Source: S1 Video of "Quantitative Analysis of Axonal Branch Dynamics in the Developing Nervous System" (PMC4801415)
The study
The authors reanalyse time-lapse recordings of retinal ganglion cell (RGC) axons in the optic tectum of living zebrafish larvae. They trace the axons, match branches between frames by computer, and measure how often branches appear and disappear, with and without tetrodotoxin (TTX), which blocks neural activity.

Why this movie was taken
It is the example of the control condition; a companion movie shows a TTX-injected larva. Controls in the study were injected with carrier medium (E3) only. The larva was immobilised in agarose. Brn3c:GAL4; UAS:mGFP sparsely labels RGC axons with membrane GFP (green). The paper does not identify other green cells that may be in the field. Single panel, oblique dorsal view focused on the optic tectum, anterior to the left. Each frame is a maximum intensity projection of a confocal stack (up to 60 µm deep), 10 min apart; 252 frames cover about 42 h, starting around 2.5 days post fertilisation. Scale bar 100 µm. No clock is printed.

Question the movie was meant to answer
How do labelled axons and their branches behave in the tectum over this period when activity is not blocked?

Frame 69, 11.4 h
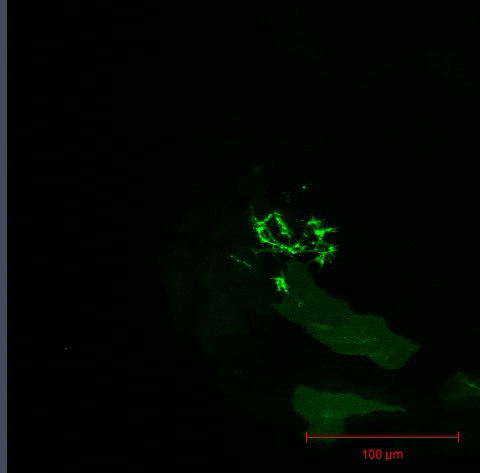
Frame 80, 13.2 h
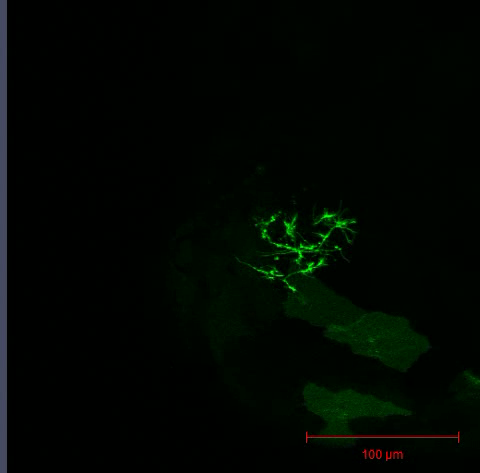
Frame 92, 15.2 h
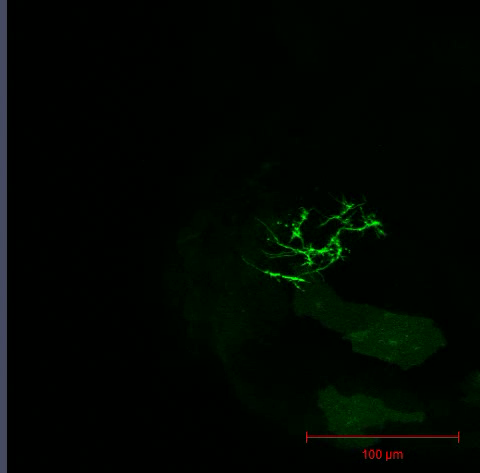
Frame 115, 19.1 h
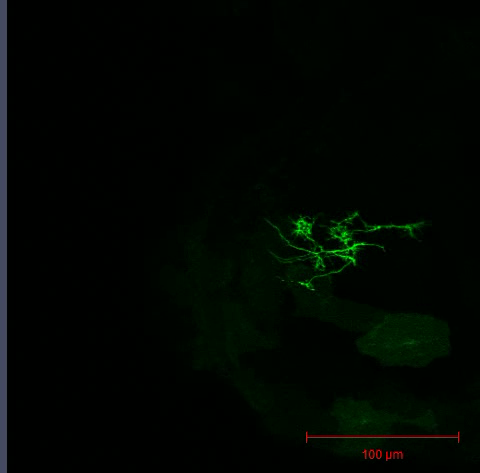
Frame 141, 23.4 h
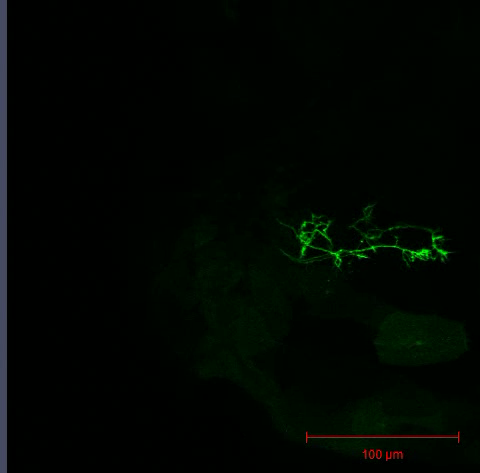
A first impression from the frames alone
An arc outlives its apparent parent shaft by about 3 h, carries a splayed tip facing the gap, then fragments itself. Seen: the thick shaft is segmented at 15.6-16.7 h and beaded by 17.9 h. The arc stays smooth and at 20.2 h ends in a small splayed tip pointing back toward the lost stretch. By 21.6 h only spots remain, and by 22.8 h almost nothing. Known: a severed distal axon can stay intact for hours before it fragments abruptly. Inference: if the arc was distal to the lost shaft, this is a natural latent phase without deliberate injury, with an orphaned segment still making growth-cone-like protrusions. A separate axon crossing in projection would also fit. The background and paper's branch statistics do not obviously separate this from ordinary branch loss.

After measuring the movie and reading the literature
The arc came from an older axon's tip
In one zebrafish larva, a nerve-branch arc that outlives a dying neighbour was not that neighbour's branch but grew from an older axon's growing tip, which had lost its visible stalk about an hour before; whether the tip was truly cut off cannot be told from this flattened, compressed movie.

What cannot be settled comes first. Whether the arc's source was cut off needs the original z-stack, which is not available. The substitute, injecting faint threads into the frames, recovered threads of amplitude 18 or less in only 9 of 14 frames, and none up to 24 in two. This is one event in one movie; the companion movie shows no growing fragment.

The first reader's sequence is real. A newcomer axon's shaft loses its near end at f95-97, segments and beads. The arc beside it stays continuous in 43 of 44 frames and then breaks up at f126-131, while neighbouring axons keep their brightness. The delay is 4-5 h. The splayed tip is nearly static.

The parentage is wrong. Traced backwards, the arc is one of two arms put out from f72 by the growth cone of an older axon. The newcomer makes lasting contact only at about f80. When the newcomer dies, the cone's own shape, arc and lower twig, is what remains.

The cone itself behaves oddly. Its tether is detected in 14 of 14 frames before f66 and in 0 of 7 frames f66-72, and the stump pulls back. Up to f79 the piece's area grows from 95 to 174 um2, and its skeleton from 20 to 72 um, at nearly constant summed fluorescence. The attached newcomer brightens about tenfold, partly because it enters the imaged depth. That fits a closed membrane bag drawn out into two arms. Against this, weak bridging to the arbor exceeds every random control in four frames, f73, 74, 77 and 78, and two others are marginal. I put true separation at about even odds.

After f80 the separate-fragment reading loses its support. The arc is linked to the main arbor in all 47 frames to f126. Overlap in projection would look the same, but nothing here shows independence, so its final breakup may be ordinary loss of a branch. Wallerian latency is therefore untested.

The paper does not report this; Figs 1-5 pool branches as born or deleted. The nearest paper opened shows cut zebrafish lateral-line axons staying intact for about 3 h and then fragmenting. Fly endings shed boutons that shrink or break up. Growth of cut retinal axons is known to me only from memory. What may be new is a natural loss of the tether followed by growth. Photoconverting such a cone once its tether goes would test it.

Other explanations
1. Newcomer is the parent, arc is its latent distal segment (first reader). FOR: continuous in projection at about f81-99; newcomer lost proximally first; cut fish axons have a lag of about 3 h. AGAINST: the arc had its own growth cone before lasting contact. About 10%. A join after contact, followed by loss of support, about 15%; severed and passing axons did not fuse in 0 of 7 sarm1-mutant cases, a different axon type.
2. Hidden thin link to the older axon at f66-79. FOR: bridging of 2.2-3.8 above null at f73, 74, 77, 78; poor thread recovery in several frames. AGAINST: the same tether was seen in 14 of 14 earlier frames; stump recoil; flat summed signal. About 45%.
3. From about f82 the arc is joined to, or a branch of, the posterior arbor, and f126-131 is ordinary branch loss. FOR: linked in 47 of 47 frames. AGAINST: overlap in projection gives the same result; it fades and breaks along its length and does not retract. About 60%.
4. Focus, gain or splice artefact. AGAINST: no repeated frames; stable neighbours. Under 5%.

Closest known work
- PMC3780720 (opened), nearest: laser-cut zebrafish lateral-line axons at 3 dpf stay intact about 3 h, then fragment, with clearance at about 5 h. Same: intact, then abrupt breakup. Differs: deliberate cut, peripheral axon, and I saw no growth of the detached piece in the passages read. Left as new: one apparent spontaneous loss of a tether by a central RGC growth cone that went on growing.
- PMC2724735 (opened): growing fly nerve-muscle endings shed boutons that shrink or break up. Differs: shed pieces do not extend.
- PMC7382949 (opened): severed axons in sarm1-mutant zebrafish did not fuse with regrowing ones (0 of 7).
- PMC4556669 (opened): zebrafish RGC growth cones translate a reporter locally; nothing on detached cones in the passages read.
- PMC9856751 (abstract opening only): fly dendrites torn off in development.
- From memory, not opened: Harris, Holt and Bonhoeffer 1987 (cut Xenopus retinal axons keep growing and arborise); Shaw and Bray 1977 (isolated growth cones keep moving); Bishop et al. 2004 (axosome shedding). Leads, not tests.

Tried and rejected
- Newcomer as the arc's parent: rejected by tracing back.
- Isolation for about 10 h: dropped, linked to the arbor in 47 of 47 frames from f80.
- Strong claim of no thread at f66-79: narrowed after the injected-thread test and the wider null.
- Ring test for links: clear with the tether present, low at f67-69, confused by twigs and neighbours at f70-71 and later.
- Cone-centred averaging: clear tether at f55-64, none steady at f66-72.
- Active growth of the f110-125 tip: little change.
- Growing fragment in S2: none seen.
- Dimming or repeated frames: rejected. A few saturated pixels in the cone (0-13 per frame) slightly depress the early sums.

